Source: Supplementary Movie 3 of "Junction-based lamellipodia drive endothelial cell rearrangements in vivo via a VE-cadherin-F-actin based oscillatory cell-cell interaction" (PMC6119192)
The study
The authors film living, anaesthetised zebrafish embryos to ask how endothelial cells move relative to one another while staying joined, mainly during formation of the dorsal longitudinal anastomotic vessel (DLAV), where neighbouring sprouts meet and connect. They follow F-actin and the junction proteins VE-cadherin and ZO1.

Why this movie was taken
It is part of the basic description of endothelial junctions in untreated embryos, at high time resolution. The embryo expresses EGFP-UCHD, an F-actin reporter, in endothelial cells (Tg(fli:Gal4ff; UAS:EGFP-UCHD)). The single panel shows the DLAV region at about 32 h post fertilization (the related figure legend says 30 h) in inverted contrast: darker means more signal. Frames are confocal stacks, probably shown as maximum projections, 90 s apart. The printed clock appears to be min:s and to restart after 60 min, so the final 33:00 is probably 93 min. The scale bar length is not stated for the movie; the related figure uses 5 µm. Arrows, if present, mark features chosen by the authors.

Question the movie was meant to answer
How is F-actin distributed at and around endothelial cell junctions in the forming DLAV, and does its distribution change over time, where and in what direction?

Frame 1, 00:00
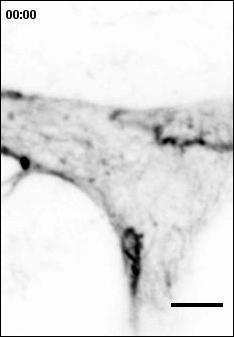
Endothelial cells are building the DLAV here: sprouts climb between the somites, and their tip cells meet neighbours dorsally and join into one lengthwise vessel. In other zebrafish embryos such contacts begin as junctional rings around newly formed apical membrane (PMC8380458), which lengthen as the cells slide over each other and eventually enclose a lumen. VE-cadherin holds the cells together and couples, with ZO1, to cortical actin, so the junction must stay adhesive while being remodelled. EGFP-UCHD binds F-actin in the endothelium; the movie asks whether actin at these junctions is a static belt or reaches beyond them, and in which direction.

At the start, a broad intersegmental sprout already opens into the forming DLAV, giving a T-shaped branch point. F-actin is concentrated in a few places. A kinked, uneven band along one DLAV arm is probably a cell-cell junction; a fainter stretch continues it to a small hook at the vessel's dorsal edge near the branch point. The cortex next to the band is denser in actin on its arm side than on its stalk side, as expected if different cells, or overlapping ones, lie there. In the stalk, a narrow loop crossed by a strut looks like an elongated junctional ring, with small spurs at its dorsal end; its ventral taper may only reflect the still unfocused lower stalk. Both identities are inferred, since no junction marker is shown. Elsewhere the cortex holds only a faint meshwork and puncta. Thin processes leave the ventral DLAV edge beside a dense actin spot, probably filopodia. One frame cannot show whether the spurs are protruding.

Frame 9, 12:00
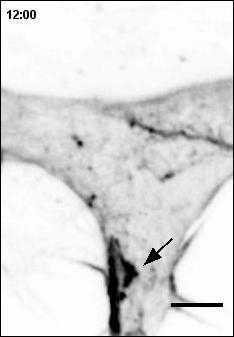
The endothelial cells are pushing actin out from the stalk junction in bursts rather than holding it as a static belt. A dense patch swells at the ring's ventral end on the side facing the stalk's middle by 04:30, shrinks to a thin line with short ventral spurs by 07:30, then regrows into the broad, pointed wedge now at the arrow. This growth, loss and regrowth within minutes suggests a small lamellipodium-like protrusion built by branched-actin assembly, probably spreading one cell over its neighbour. A fold of overlapping membrane could look similar in projection, and without a junction marker I cannot tell which cell makes it.

The ring's two sides have moved apart, consistent with an enlarging contact. The DLAV junction bursts too: at 09:00 part of its line gives way to a diffuse actin fan on the stalk-facing side of a dense knot, and within 90 s it is a dense line again. By 12:00 this line is thinner and straighter than at the start, probably because tension along it rose. Short-lived actin rings and crescents also flare in the cortex away from the junctions, so actin bursts are not exclusive to them. Fine filopodia now leave both stalk edges.

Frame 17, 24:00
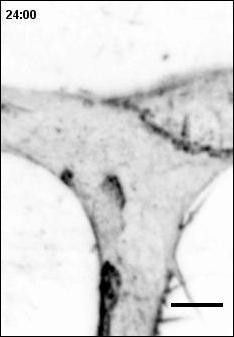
The DLAV junction is now the busier site: its actin is repeatedly reshaped along the contact. From the thin line at 12:00 it thickens, then buckles into a step at the authors' arrow by 16:30. Actin gathers beside the step, which is smoothed out by 22:30, leaving a broad, beaded band with a spur pointing dorsally. This is probably local protrusion followed by junction realignment, though uneven tension could also bend the line. The straight state I attributed to tension was therefore short-lived. Dense actin also fills in the faint stretch leading to the contact's dorsal tip at the vessel's dorsal edge. That tip already lay near the branch point at 00:00 and has moved no further than the vessel, so this strengthens an existing contact rather than showing it lengthen along the DLAV.

In the stalk, the wedge opens into a loop at 13:30, fades by 19:30 and partly regrows, so the bursts repeat at the same place. The ring's dorsal end meanwhile recedes ventrally, which weakens my enlarging-contact reading. Cortical actin arcs keep appearing away from junctions, including a broad crescent at the branch point, perhaps actin waves. Filopodia persist mainly on the stalk edge opposite the ring.

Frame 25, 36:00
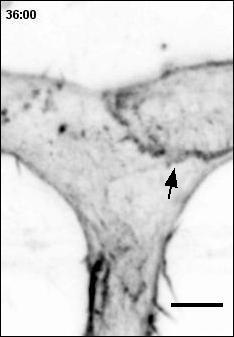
An endothelial cell contact in the DLAV is now being pushed outward as a broad front, rather than only stepping locally. From 28:30, at the authors' arrows, the inner stretch of the junctional band loosens, then splits into separate strands by 31:30. A diffuse actin meshwork fills the arm side of the contact by 34:30, and by 36:00 a ragged line bows toward the stalk, beyond what vessel drift explains. One cell is probably extending a branched-actin lamellipodium over its neighbour, with junction re-forming at its front, though without VE-cadherin signal a tilting or folding contact remains possible. A second site begins at the later arrow, where the dense line gives way to a faint fan facing the stalk.

The contact's dorsal end moves only with the branch point, but the line leading ventrally from it steepens from about 30° at 24:00 to about 45° to the DLAV's length. The actin-denser arm domain thus widens at the stalk's expense, unless the vessel is rolling. In the stalk, the loop opens at 30:00, then narrows to parallel strands. Rounded cortical arcs appear and vanish within a frame or two; besides actin waves, they could be actin-coated membrane blebs.

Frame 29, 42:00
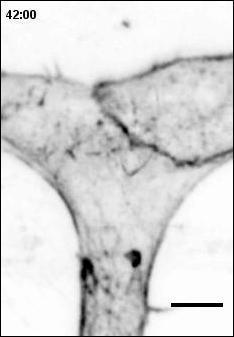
The endothelial contact in the DLAV is consolidating after its protrusive phase. The gap at the arrow closes by 37:30, and by 39:00 a dense, continuous line bows toward the stalk roughly where the faint fan had reached. This supports protrusion followed by junctional actin re-forming near its front. The line then clumps into steps at 40:30 and pulls into a thin, sharp, nearly straight band by 42:00, while the meshwork on the arm side clears. Tension along the contact has probably risen again, and the middle of the bow flattens back slightly, so not all the advance is kept. A faint V-shaped loop now projects stalkward from the band, perhaps a new protrusion or a passing cortical arc.

In the stalk, the ring's strands draw together. Apart from it, a dense actin C appears at 40:30 and compacts by 42:00. It could be actin closing around a retracting bleb, possibly an inward one if a lumen is opening here, or a new contact. Filopodia on the stalk edge opposite the ring thin out to one.

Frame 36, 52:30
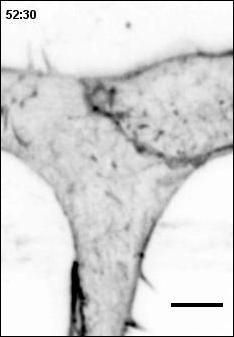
The DLAV contact has left its taut state and is being remodelled piece by piece, with protrusive-looking actin now on both sides. At 43:30 its inner stretch crumples into folds and loses continuity, so the tension I inferred at 42:00 was brief; a continuous line returns by 45:00. At the authors' arrows, a small diffuse actin fan pushes out from the dense ventral end toward the stalk at 46:30 and is largely withdrawn by 48:00, when short branches instead reach into the arm. From 49:30 actin loops build on the arm side of the dorsal end, while by 52:30 the ventral end again becomes a diffuse band edging toward the stalk, so that site bursts at least twice. Small branched-actin protrusions probably act at both ends, though folding membrane could contribute. The dorsal end shifts little beyond vessel drift, so clear lengthening there is not shown.

In the stalk, the actin C opens, becomes a dorsal crescent by 45:00 and is gone by 46:30, which rules against a lasting new contact. The V-shaped loop also vanished, favouring a cortical arc. The ring's strands instead thicken into dense parallel cables, and filopodia re-form opposite them.

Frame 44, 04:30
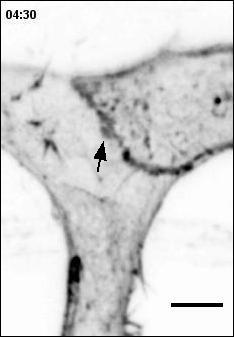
The DLAV contact goes through another cycle of crumpling, straightening and protrusion, this time with a small net advance toward the branch point. Actin piles up at its dorsal end by 54:00, and by 57:00 the contact is a continuous line with a step, sharp at 58:30. At 00:00 actin spikes reach from the step into the arm. By 03:00 the step is gone and the line is thin and straight, suggesting tension rose. Ninety seconds later, at the arrow, it loosens into a broad, streaked band bulging toward the branch point, beside a dense knot. This is probably a new lamellipodium-like protrusion starting from a taut junction, though a tilting contact could look similar.

In the stalk, the ring's cables compact into a short dense plug, fading ventrally. Crescents form and vanish, fitting waves or blebs. A thin line crosses the stalk's neck at 57:00 and again at 04:30, now with slightly more cortical actin ventral to it, perhaps a wave front or an overlapping cell edge.

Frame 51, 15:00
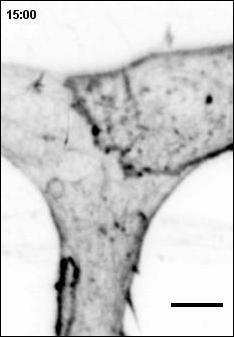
The DLAV contact completes another protrusion cycle, and this time its ventral corner keeps most of the gain. After a brief sharpening into a stepped line at 06:00, a faint actin fan spreads stalkward at the arrow by 07:30 and broadens by 09:00, while loops and a small ring form behind it on the arm side. By 12:00 actin has condensed into dense clumps near the advanced edge, then into a beaded, stepped line by 15:00. The ventral corner now reaches further into the stalk, whereas the dorsal end moves little beyond drift. This fits a branched-actin lamellipodium followed by junctional actin rebuilding near its front, although contact folding remains possible without a junction marker. A thin strand across the arm at 15:00 is too new to interpret.

In the stalk, the plug reopens into a long, narrow loop whose dorsal end stays put, so the ring had closed only temporarily. The neck line bends, breaks into arcs and disappears, favouring a cortical wave or bleb over an overlapping cell edge.

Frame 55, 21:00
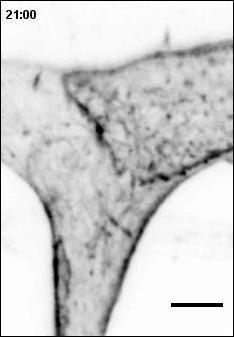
Endothelial cells now show a possible second advancing front at the stalk's neck. A faint actin arc lies there at 16:30 and rises as a dome across the branch point through 21:00, with slightly more cortical actin ventral to it. Such steady travel reopens the overlapping-edge reading I had disfavoured, although an actin wave or an expanding lumen membrane could also look like this.

The DLAV contact first smooths out its step. A diffuse fan then appears stalkward of its ventral corner at 18:00, beside an actin clump in the arm, and a beaded line re-forms by 19:30. By 21:00 the contact's upper part is thin around a dense knot, but the corner is discontinuous; its earlier gain is largely kept.

The stalk ring becomes asymmetric: actin leaves its inner strand but stays dense along the vessel edge, while its tip narrows and shifts dorsally, beyond drift. On the opposite edge, the filopodium is lost after 18:00 as the border straightens, actin lines it and the stalk narrows ventrally, perhaps reflecting rising cortical tension.

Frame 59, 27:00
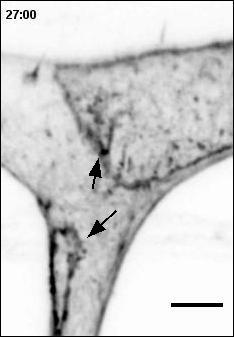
An endothelial cell at the stalk ring is now probably making a broad new protrusion, spreading the ring about as wide as its widest state early in the movie. An actin patch forms on the inner strand by 22:30, condenses into a dense spot bordering a triangular loop at 24:00, then frays outward at the authors' arrow. By 27:00 the ring's dorsal part is roughly twice as wide as at 21:00, with a ragged meshwork facing the stalk's middle. This fits branched actin pushing the contact sideways; dorsal lengthening is not clear beyond drift.

The DLAV contact re-forms first: short spikes point stalkward from its knot at 22:30, and by 24:00 it is a continuous, smooth curve joined to the ventral band. It then loosens at its arrow, and by 27:00 a dense V-shaped tip borders a diffuse patch where the line was, probably another lamellipodium, or folding membrane.

The neck dome vanished by 22:30, so a cortical wave or bleb is again likelier than an advancing cell front. An actin loop in the opposite arm at 22:30 and a thin line crossing that arm at 24:00 were equally brief.

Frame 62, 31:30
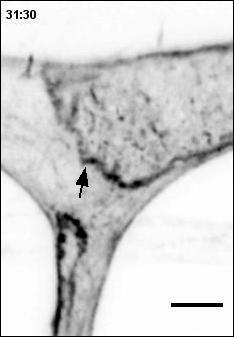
The endothelial contacts are turning their last protrusions into junction, and this time the stalk ring extends dorsally as well as sideways. Its ragged meshwork condenses into a dense dorsal cap by 28:30, compacts into a small ring by 30:00, then reopens as a thick actin arch by 31:30. The cap ends clearly closer to the branch point although the DLAV hardly shifts dorsally, so the dorsal lengthening that was unclear at 27:00 now looks real. The ring also keeps most of its added width, consistent with branched actin advancing the contact before denser junctional actin forms.

In the DLAV, the V-shaped tip becomes a clump, then beads, and by 31:30 a dense stepped line joins the ventral band. The contact's dorsal end and the corner at the arrow both move toward the opposite arm beyond vessel drift, whereas the ventral curve stays put. A thin actin arc crossing the contact at 30:00 lasts one frame, perhaps a filopodium or bleb rim. The stalk keeps narrowing ventrally.

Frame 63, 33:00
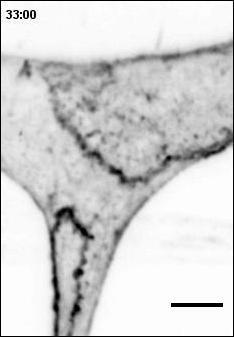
The endothelial contacts end the movie consolidating, most clearly in the stalk. The thick actin arch thins within 90 s into a sharp, angled line with a short spur toward the opposite stalk edge, while the inner strand becomes a beaded cable and the outer one a thin, straight line. The strands also separate further ventrally, so the ring is now wider along its length. Actin is probably being repacked from protrusive meshwork into junctional cable, with the spur perhaps seeding the next protrusion. The dorsal tip shifts little beyond drift, so its earlier gain is held rather than extended.

In the DLAV, the step is pulled into a smoother, continuous diagonal, probably by tension, and the corner gives back some of its advance. A new kink forms in the ventral band.

Overall, junctional actin was not a static belt: local bursts repeatedly reached beyond the contacts, and only some left net advance. Which cell protruded remains unresolved without a junction marker.

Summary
Endothelial cells building the DLAV must change their contacts while staying joined: cortical actin supports VE-cadherin adhesion, and branched actin can push cell edges over neighbours. Two probable junctions did this here, over about 93 minutes. The DLAV contact cycled between thin, taut-looking lines (12:00, 42:00, 03:00 after the clock reset) and diffuse or crumpled fronts (09:00, 36:00, reset 04:30, 18:00, 27:00), usually re-forming a line within minutes. Its tapered dorsal tip lay near the branch point from the start and mostly moved with the vessel, so lengthening along the DLAV is not shown. Instead the line swung about that tip, from about 25° to the DLAV's length to almost 60°, and its bowed ventral part reached into the stalk. The arm domain, where cortical actin is denser, widened accordingly, although vessel rolling could contribute. In the stalk, the ring repeatedly grew patches, collapsed to a plug (reset 04:30), reopened, then widened and extended dorsally (reset 27:00–31:30). That late extension partly recovered an earlier retreat: the tip still ended further from the vessel's dorsal edge than it began.

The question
F-actin forms uneven lines and beads along the presumed junctions, with transient patches reaching beyond them, and this distribution changes within 1.5–5 minutes. At the DLAV contact, diffuse fans mostly spread toward the stalk or opposite arm (09:00, 36:00, 46:30; reset 04:30, 07:30, 18:00), while structures facing back into the arm were more often spurs, branches or loops (24:00, 48:00, 52:30, reset 00:00). Ring patches faced the stalk's middle, outward from the ring (12:00, reset 27:00), with late dorsal extension (reset 31:30). Dense lines often followed near the advanced edge (39:00; reset 15:00, 33:00). The movie clearly shows changing actin, but answers direction only partly: the fans favour an outward direction without being exclusive. Growth of the actin-denser arm domain hints that its cell advances, but that density could also mark two overlapping cells, and projection without VE-cadherin or ZO1 cannot identify the protruding cell or exclude folding.

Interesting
Taut and protrusive states alternate at one contact. In cultured endothelium, local loss of junctional tension induces Arp2/3-dependent intermittent lamellipodia (PMC5738342), and in the zebrafish DLAV oscillatory actomyosin contractions straighten zigzag junctions (PMC11564304). The same cycle may act here; the alternation is visible, but no tension or myosin reporter shows its mechanism. Laser-cutting the line in each state, or inhibiting Arp2/3 or ROCK, would test it.

Actin arcs and rings flare away from the junctions, such as the C at 40:30 and the dome at reset 21:00. They could be actin waves, or blebs, including inverse blebs, which in lumenising zebrafish vessels are pushed inward by blood pressure and retracted by transient cortical actomyosin (PMC7603353). I am sure they are transient, not what they are. Imaging a membrane marker with EGFP-UCHD, and reducing blood pressure, would separate these.

The stalk narrows late (reset 15:00–33:00, by about a third at ring level) as filopodia disappear and one border gains actin. This may mark a switch from exploration to contractile maturation, or simply vessel rotation; confidence is low. Three-dimensional imaging with a myosin reporter would help.

